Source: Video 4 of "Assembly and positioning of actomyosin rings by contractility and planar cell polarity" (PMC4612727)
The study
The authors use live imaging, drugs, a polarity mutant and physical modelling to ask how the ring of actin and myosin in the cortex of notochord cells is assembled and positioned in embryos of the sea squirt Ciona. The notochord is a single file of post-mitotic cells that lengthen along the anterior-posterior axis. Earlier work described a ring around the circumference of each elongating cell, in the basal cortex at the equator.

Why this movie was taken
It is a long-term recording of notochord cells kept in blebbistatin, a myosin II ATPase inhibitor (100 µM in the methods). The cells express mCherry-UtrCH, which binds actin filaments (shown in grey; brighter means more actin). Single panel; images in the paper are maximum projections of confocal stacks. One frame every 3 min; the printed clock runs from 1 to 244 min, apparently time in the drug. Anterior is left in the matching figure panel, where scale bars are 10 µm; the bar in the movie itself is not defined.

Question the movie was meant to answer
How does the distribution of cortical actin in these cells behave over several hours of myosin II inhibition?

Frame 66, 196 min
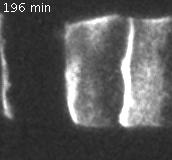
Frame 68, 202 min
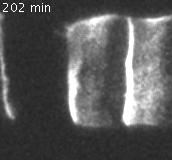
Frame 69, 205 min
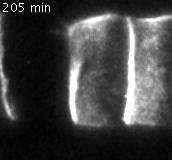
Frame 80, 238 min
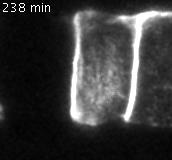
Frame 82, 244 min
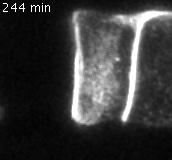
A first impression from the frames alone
The anterior cell sends a fine actin-containing process forward from one basal corner. Seen: the corner becomes ragged with short spikes around 181-187 min. From about 196 min a thin, faint line projects forward past the anterior lateral face. It is visible at 202, 205, 208, 214 and 229 min and still faintly at 235 min. The notes do not mention it. Established: after elongation, Ciona notochord cells become motile and extend protrusions along the basal surface. Inference: this could be an early or drug-released crawling protrusion at the same corner where basal actin is biased. That would mean the anterior actin bias also marks where protrusions form. A retraction fibre left by a retreating edge is equally possible.

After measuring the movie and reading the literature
A thin strand left as a cell retreats
In one sea squirt notochord cell kept for about three hours in a myosin-blocking drug, one corner pulls back about 2 µm and a faint actin-containing strand remains in front of it, its far end staying near where the corner had been, so it looks more like a strand left behind than one sent forward.

A Ciona notochord cell meets its neighbours at flat anterior and posterior faces and the sheath at its basal surface. The finding says that a cell kept without myosin II activity sends a fine actin-containing process forward from one anterior basal corner.

First, what could not be tested. No recording has fast enough frames to see growth, a membrane or adhesion marker to see attachment, or untreated cells of the same age. Cause and any drug effect are therefore open, and this is one strand in one cell, at 1 of its 2 anterior corners.

The strand exists. Spikes appear on the corner at 175-187 min and a thin faint strand lies ahead of it from about 190-196 to 238 min. It is just visible in the published panel at 225 min.

Its direction is the weak point. Between 187 and 214 min the corner edge moves back about 10 pixels (2 µm), 8 of them in 12 minutes, while the strand's far end stays at x 49-54, about where the corner had been. At that height the next labelled cell forward hardly moves. The one apparent forward jump, at 205 min, falls on a change of display background. When later frames are degraded to the earlier display, most of the jump disappears, though about 3 pixels remain at the lowest threshold. The lower anterior corner barely moved and has no strand.

Other measurements point the other way. The middle of the same face also retreated about 8 pixels without leaving a strand, so retreat alone is not enough. Against the posterior border or the neighbour's lower tip, the strand's end would seem to advance. I put a retraction fibre at about 70% and true protrusion at about 20%. The first reader's own refuting pattern, a corner retreating from a fixed point, is what is mostly seen, but attachment is inferred.

The second cell does extend: its upper anterior corner spreads forward from 2.9 to 5.2 µm between 223 and 244 min. That is 1 of 2 cells, at a time when the front cell is also changing shape, so a passive cause is possible. It is plain in Fig 2J but unmarked.

Videos 1-3 show no strand in the frames sampled but end by 108 min, too early to count. The source text found by search discusses only the rings. The nearest paper opened, PMC11341064, describes extending leading edges and retreating trailing edges in later, untreated cells. What is left is one minor strand, and no evidence that actin bias marks where protrusions form.

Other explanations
1. Active forward protrusion, an early version of known anterior-posterior crawling, about 20%. For: late stage (21 hpf plus over 3 h); residual 3 px tip advance; advance relative to the posterior border; the second cell's corner extends forward. Against: most of the length gained is base retreat; the tip step shrinks once display tone is matched; a thin strand is unlike a lamellipodium.

2. Mixed: tethered strand with some growth at frames 69-71, about 7%. For: the residual 3 px. Against: absent at thresholds 9 and 12 in the matched test.

3. Reconstruction streak, halo or compression artefact, or matrix/another cell's process, together about 3%. For: some tips end on block edges (x = 48); wide halo. Against: about 15 consecutive frames, follows the corner from row 42 to 18, absent on lower rows, visible in the published panel, joined to this corner.

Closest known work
Nearest opened: PMC11341064. In crawling Ciona notochord cells, anterior and posterior leading edges extend with lamellipodia and 'new extensions' while trailing edges retreat along the axis. Same: cell type, cell-end edges, advance and retreat. Differs: later stage, no blebbistatin, no thin strand in the passages read. Left as new: one thin UtrCH-positive strand at a retreating basal corner in drug.

PMC7661463 (opened): review of the same crawling, F-actin-dependent lamellipodia-like protrusions, citing Dong 2011. Differs as above. Dong 2011 itself was not opened.

PMC3913557 (opened): basal blebs in elongating Ciona notochord cells, about 3.5 min each. Differs: blebs, not a strand lasting about 45 min.

Openings only, not opened: PMC11081009, retraction fibres are left behind trailing edges and retracted protrusions; PMC12321894, blebbistatin or a catenin mutant alters filopodia-like protrusions of Xenopus growth cones; PMC4417934, blebbistatin disrupts Prickle/Strabismus polarity in Ciona notochord.

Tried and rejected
A simple threshold gave lengths of 12-15 px before frame 55 because it included the cell's halo. A halo-corrected scan gave control runs as long as the process in many frames, so its tip positions were dropped. Frame-wise excess before frame 69 often picked the curved top edge. Tone-mapping frames 55-68 up to 69 amplified noise; the reverse, degrading 69-80 to the frame-68 tone, was used instead, but frames 78-80 then scatter (54-66) as the strand fades. The wedge measure fails before frame 75, when the threshold runs into the bright cell. The corner scan in Video 3 at frames 351-361 picked up another labelled cell. The neighbour's lower tip moves right, then left, and was rejected as a reference for the corner in favour of its face at corner height; with the lower tip or the posterior border as reference the strand would seem to advance.

